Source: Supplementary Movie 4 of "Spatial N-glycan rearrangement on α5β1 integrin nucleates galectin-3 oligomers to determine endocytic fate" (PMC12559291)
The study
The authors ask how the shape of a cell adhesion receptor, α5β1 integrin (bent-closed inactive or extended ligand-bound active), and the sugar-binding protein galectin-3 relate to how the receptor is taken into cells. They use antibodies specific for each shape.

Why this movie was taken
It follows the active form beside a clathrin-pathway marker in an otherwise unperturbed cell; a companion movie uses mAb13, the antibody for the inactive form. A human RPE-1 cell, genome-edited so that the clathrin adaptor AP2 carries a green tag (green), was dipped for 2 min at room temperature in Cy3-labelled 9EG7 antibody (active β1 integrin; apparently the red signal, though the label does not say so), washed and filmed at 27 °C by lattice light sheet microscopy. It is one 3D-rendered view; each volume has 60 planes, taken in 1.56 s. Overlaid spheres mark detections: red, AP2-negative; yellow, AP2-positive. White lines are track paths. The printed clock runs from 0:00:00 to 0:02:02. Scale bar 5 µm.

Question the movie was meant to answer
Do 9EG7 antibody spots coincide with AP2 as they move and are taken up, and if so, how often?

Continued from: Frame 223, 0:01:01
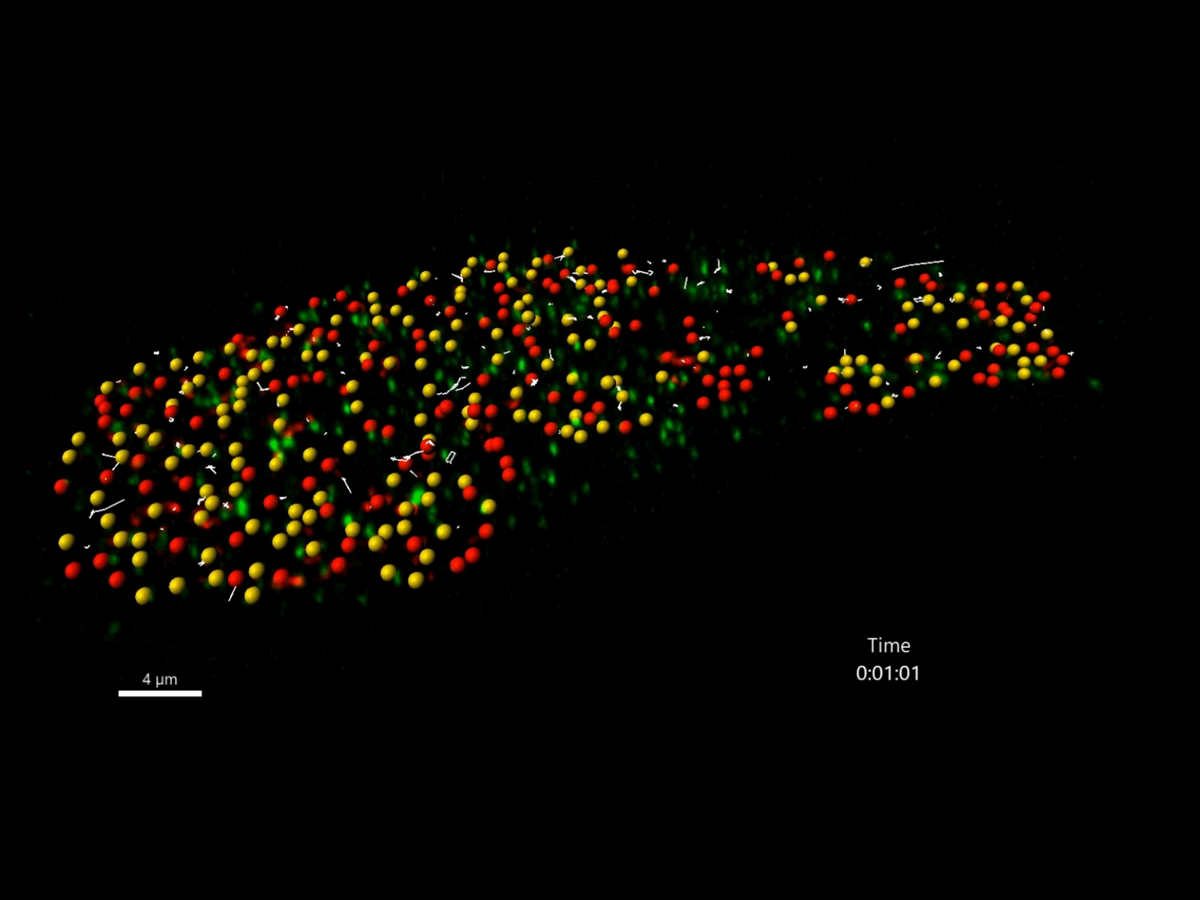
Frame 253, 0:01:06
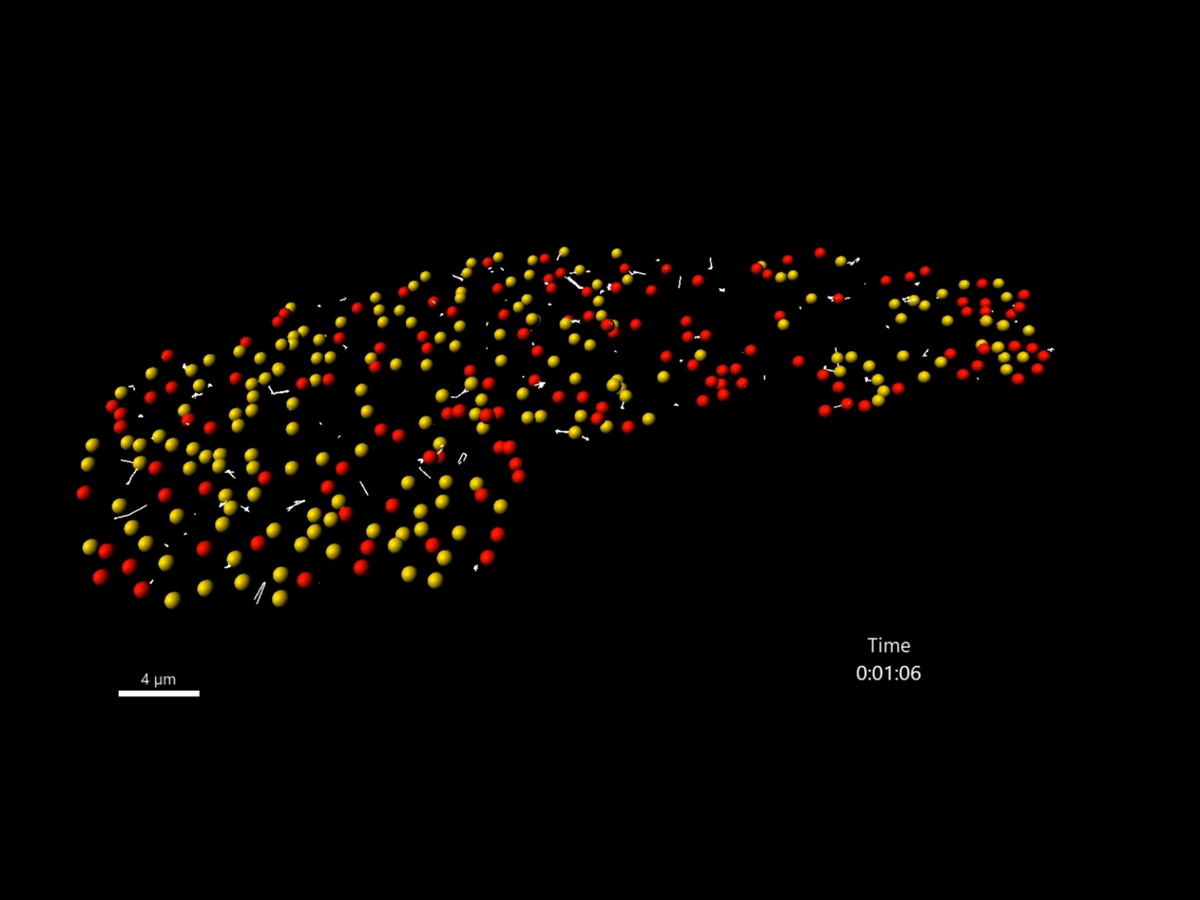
Active integrin stays mostly confined over these 5 s, three to four volumes, and AP2-positive detections still make up about 55%. Both fluorescence signals disappear together at the end because the display now shows only detections, so this is neither AP2 uncoating nor integrin uptake. It does mean that the two bright AP2 patches can no longer be followed.

Most detections of both classes keep their neighbours and class, in the broad and narrow ends alike, as expected for integrin held at or beside coated sites or in adhesion clusters. About one in twelve is lost and a similar number appears at each volume, including an AP2-negative one at the lower edge of the broad end that lasts about a second. Such brief appearances could be faint clusters crossing the detection threshold, so they are not evidence of entry.

The long path near the narrow end shortens and disappears without being extended. If paths show only recent positions, that movement stopped or its track ended, which further weakens the case for sustained transport.

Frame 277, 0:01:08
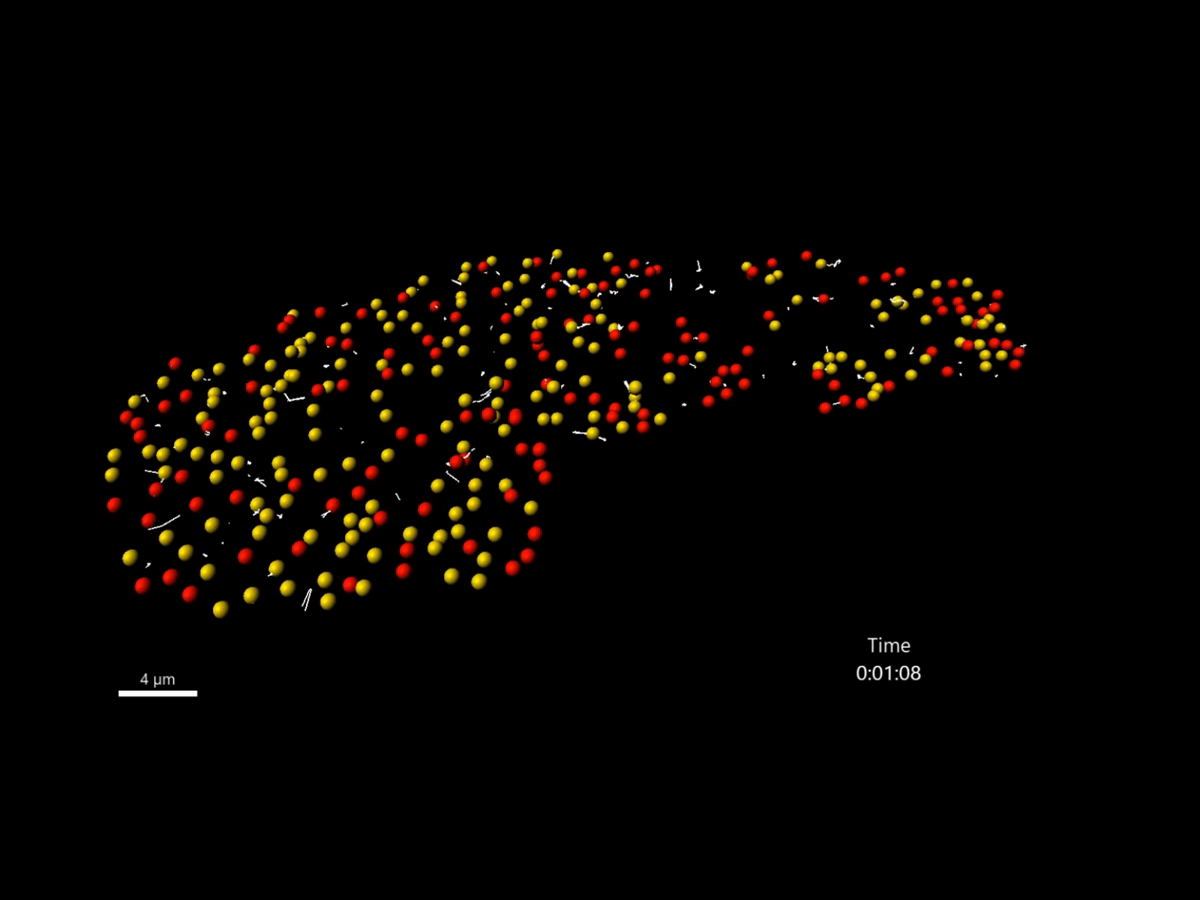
Active integrin remains mostly confined, with the usual turnover of about one detection in twelve in what is probably one volume. Most detections of both classes keep their neighbours as the view turns, while several appear together, including an AP2-positive one beside an AP2-negative one at the lower edge of the broad end. Appearance in a single step could mean integrin clustering or brightening enough to be detected, so it need not mark a new pit.

At the outer broad margin, an AP2-positive detection beside a straight path just under 2 µm long is replaced by an AP2-negative one slightly to one side, and it stays so to the end of the interval. A vesicle that loses AP2 while keeping integrin would be expected to change in this way. But detections that can be followed keep their class, so two neighbouring integrin clusters, one dropping out as the other is detected, are more likely. With AP2 fluorescence hidden, the change cannot report uncoating. The adjacent path does not lengthen, so no directed transport follows.

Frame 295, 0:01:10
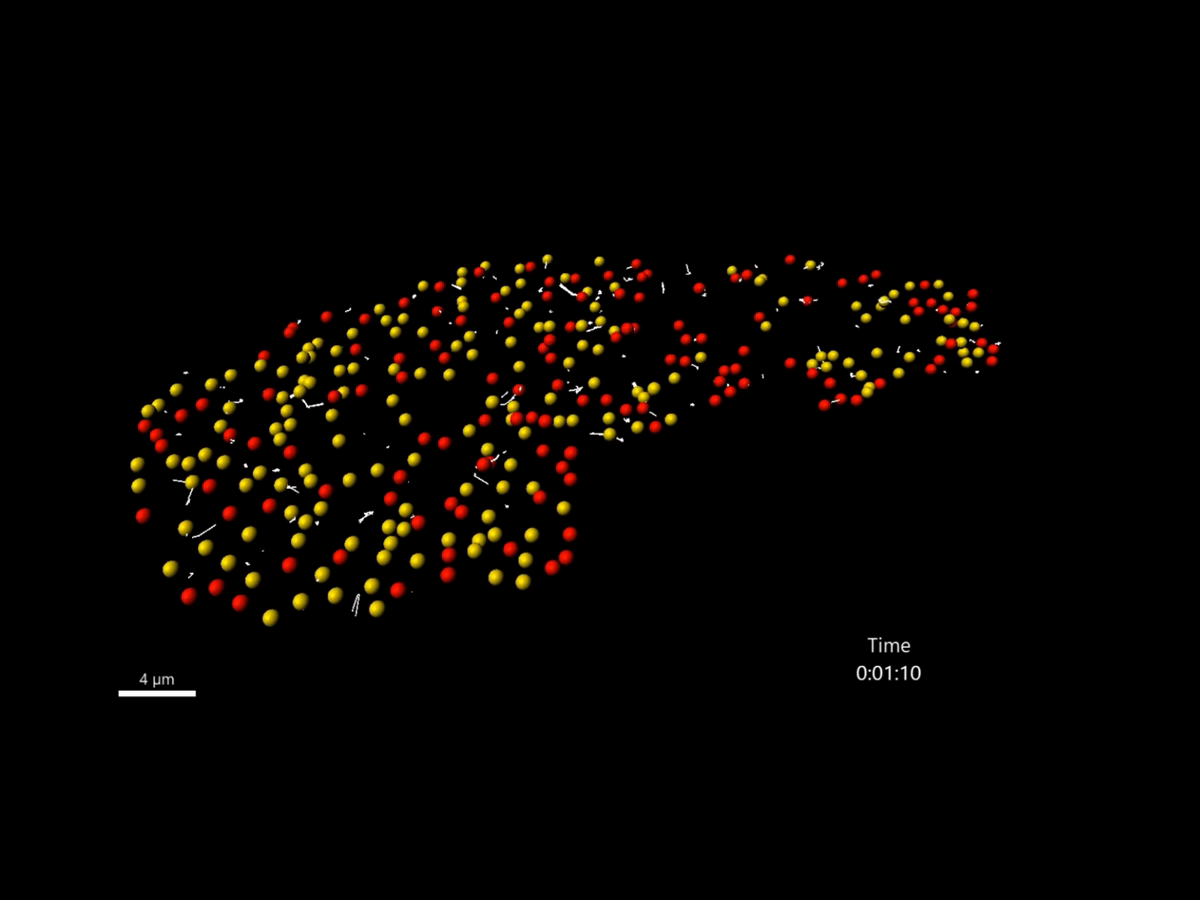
Active integrin stays confined over these 2 s, two new volumes. At the outer broad margin, the AP2-negative detection beside the straight path briefly overlaps an AP2-positive one, and only the AP2-positive one remains at the end. Both are present together, so these are two close integrin spots alternately detected rather than one vesicle that uncoated and regained AP2.

Other turnover is similarly local. At the lower edge of the broad end, the AP2-positive member of the new pair vanishes and its AP2-negative neighbour stays. Further in, an AP2-negative detection disappears while its short, kinked path remains. Either could be integrin dimming or dispersing, but no inward movement marks them as entry. Most other detections keep their neighbours and class, so AP2 association remains widespread, at just under 60%.

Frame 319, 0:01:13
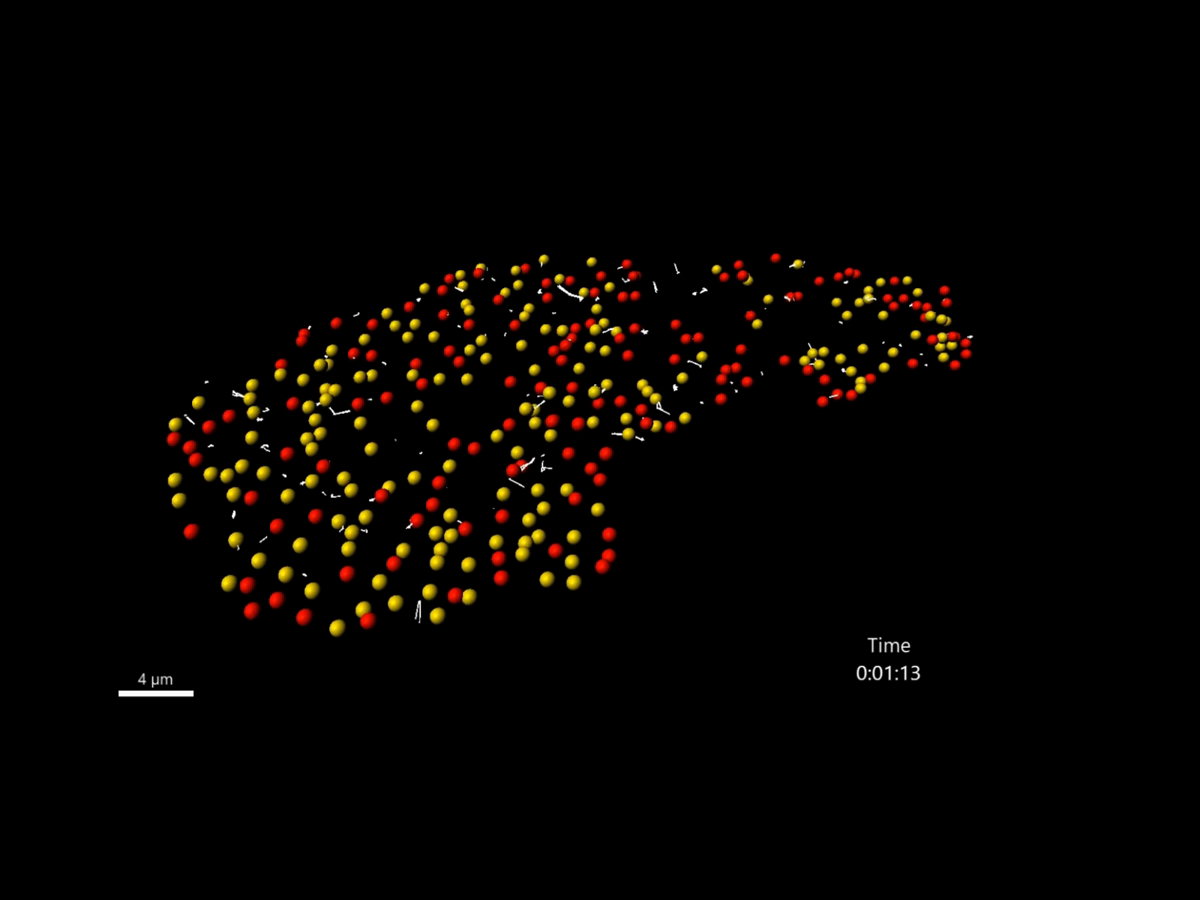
Active integrin remains confined over these 3 s, and two recent disappearances now look like detection gaps rather than uptake. In a single step, an AP2-positive detection returns beside its AP2-negative neighbour at the lower edge of the broad end. Further in, an AP2-negative detection reappears where a kinked path had been left without one. An internalised carrier moving away would not be expected to return to the same place within seconds, so these are probably stationary integrin clusters fluctuating around the detection threshold.

A few new AP2-negative detections also appear beside existing AP2-positive ones, but nothing shows whether these are separate clusters. Near the middle, a path of about 1 µm and an adjoining zigzag appear beside AP2-negative integrin. That could be a brief displacement or a linking error; it is not sustained transport. The straight path at the outer broad margin shortens while its AP2-positive detection stays, supporting paths that show only recent positions. Overall AP2 association stays widespread.

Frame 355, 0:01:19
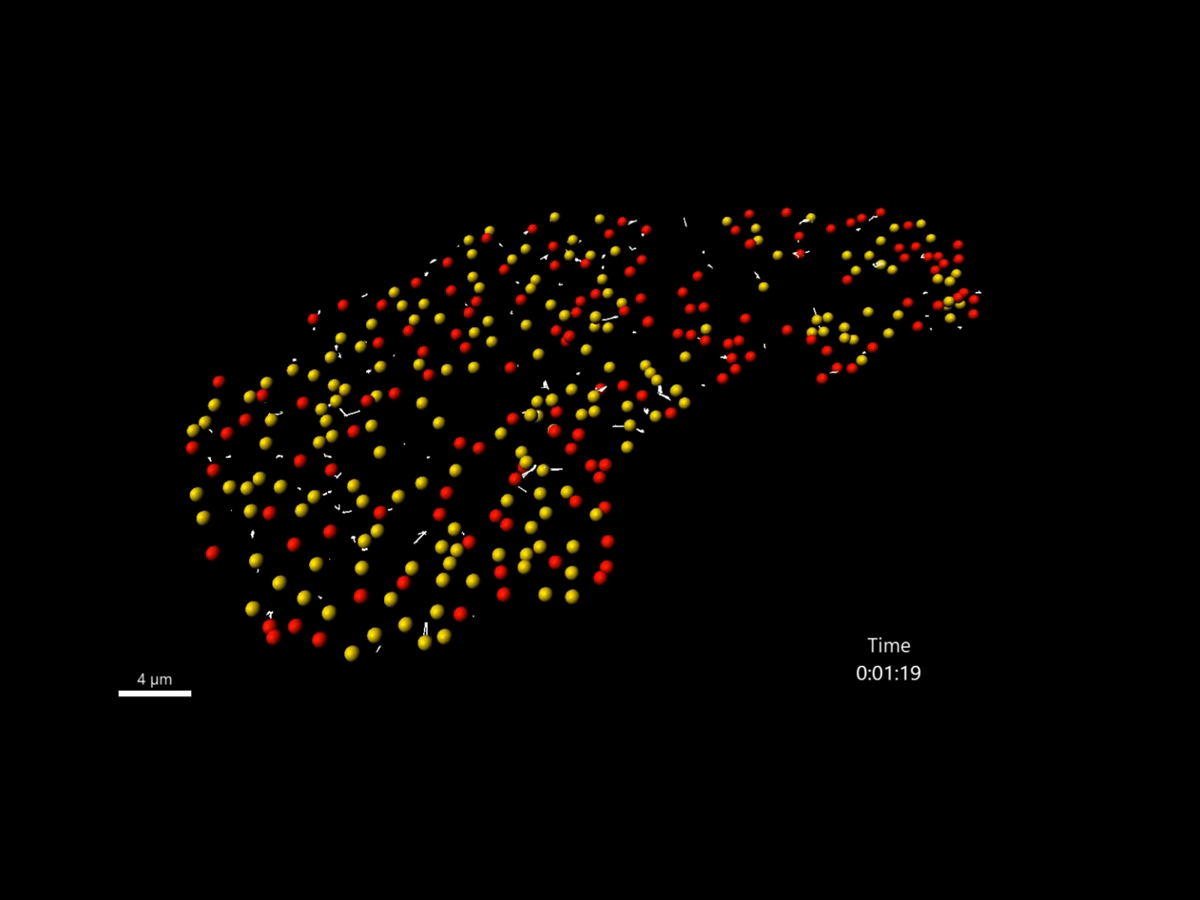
Active integrin stays confined over these 6 s, about four volumes, and about 55% of the detections remain AP2-positive. The cell's apparent widening comes from the view tilting. At the lower edge of the broad end, an AP2-positive detection vanishes, returns and vanishes again beside a steady AP2-negative neighbour, extending the pattern of clusters fluctuating around the detection threshold.

One loss is less easily dismissed. In the broad end, an AP2-negative detection on a short, kinked path disappears by 1:16 and stays absent to the end, leaving only its path. It has gone and come back before, but this time it misses four volumes, longer than the single-volume gap that most returning detections show. That could be a jiggling carrier that has entered, or integrin dispersing; no inward movement is seen.

Near the middle, AP2-positive detections appear at the end in front of or beside the AP2-negative ones, which are still there. Neighbouring clusters newly detected explain this better than integrin meeting AP2.

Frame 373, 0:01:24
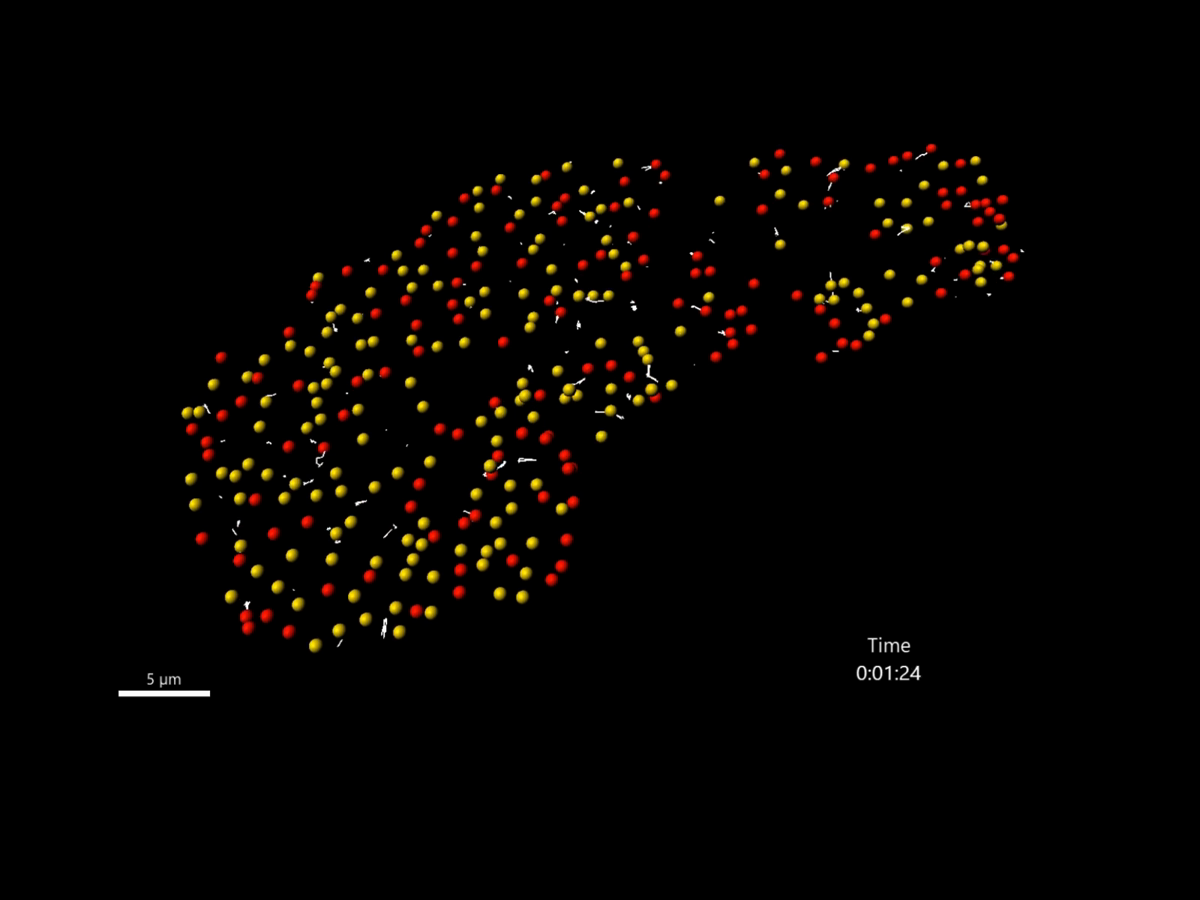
Active integrin stays confined over these 5 s, about three volumes, and AP2 association remains widespread, with no sustained transport or inward movement. Near the middle, the AP2-positive detections that appeared at 1:19 are gone by 1:21, and one overlaps the same group again by 1:24. The AP2-negative detections there persist throughout, so neighbouring clusters alternately detected explain this better than AP2 binding and leaving.

At the lower edge of the broad end, an AP2-positive detection at one end of a doubled path about 1 µm long is lost, one appears near the other end around 1:22, and by 1:24 both are gone. This could be a brief hop followed by uptake, but linking between two flickering sites is as likely.

The AP2-negative integrin lost from its kinked path at 1:16 is still absent after about 8 s. At the outer broad margin, an AP2-positive and an AP2-negative detection appear by 1:21 beside an existing AP2-negative one and persist. Integrin may be clustering there, though 3 s cannot establish a new pit.

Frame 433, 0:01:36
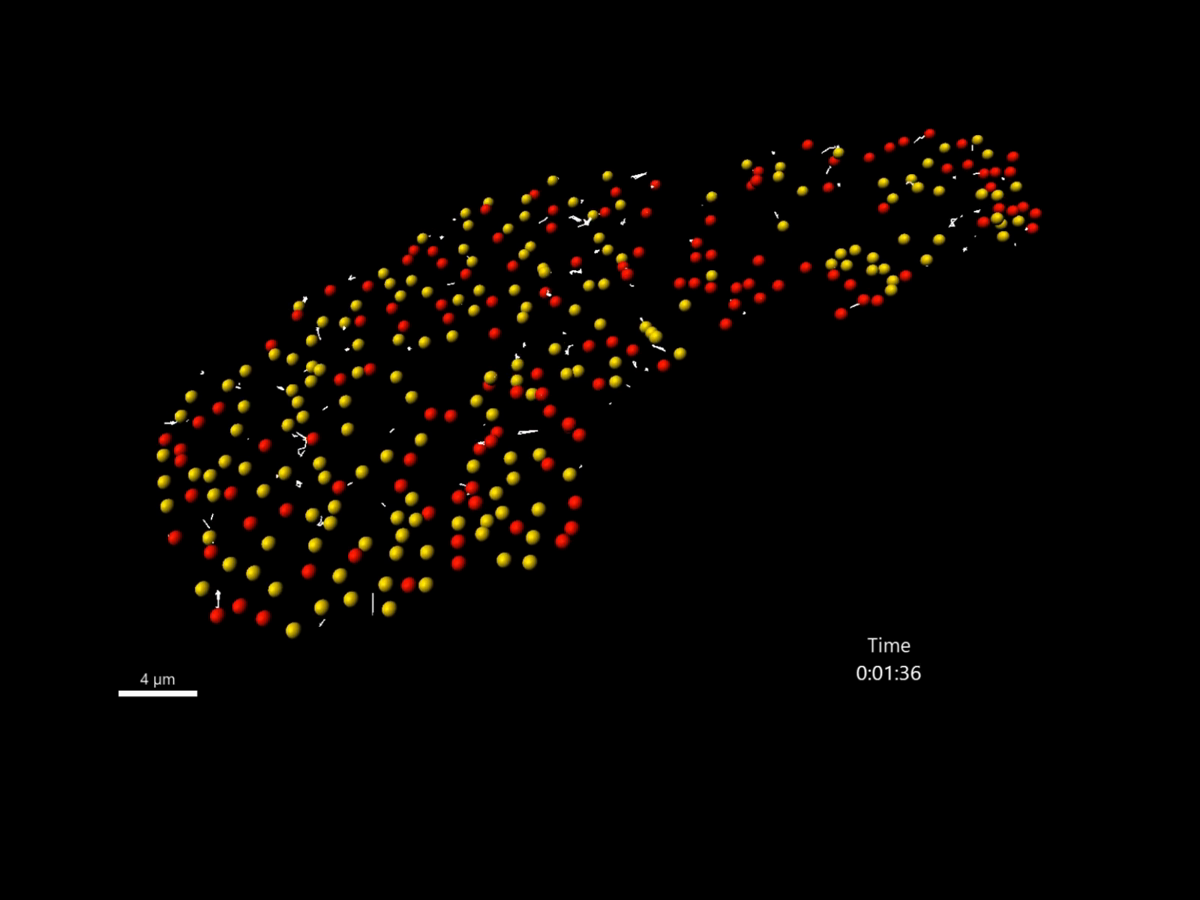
Active integrin stays confined over these 12 s, about eight volumes. AP2 association remains widespread, and the cell's apparent narrowing comes from the tilting view.

At the lower edge of the broad end, an AP2-positive detection returns to one end of the doubled path for a single volume at 1:27, then is gone to the end of the interval. The loss at 1:24 was therefore not yet uptake; the later absence is compatible with entry, but dispersal or dimming below threshold fits too, and the path does not lead inward.

Near the middle, the AP2-positive member of the overlapping group is gone by 1:25, while AP2-negative integrin remains. Two flickering neighbours explain this without AP2 leaving.

In the broad end, AP2-negative integrin on a long zigzag path vanishes and returns several times and is steady from about 1:32. This is a separate site from the short, kinked path emptied at 1:16, where nothing has come back after 20 s. That makes the kinked-path site the strongest candidate so far for integrin that has really left, by entry or by dispersing.

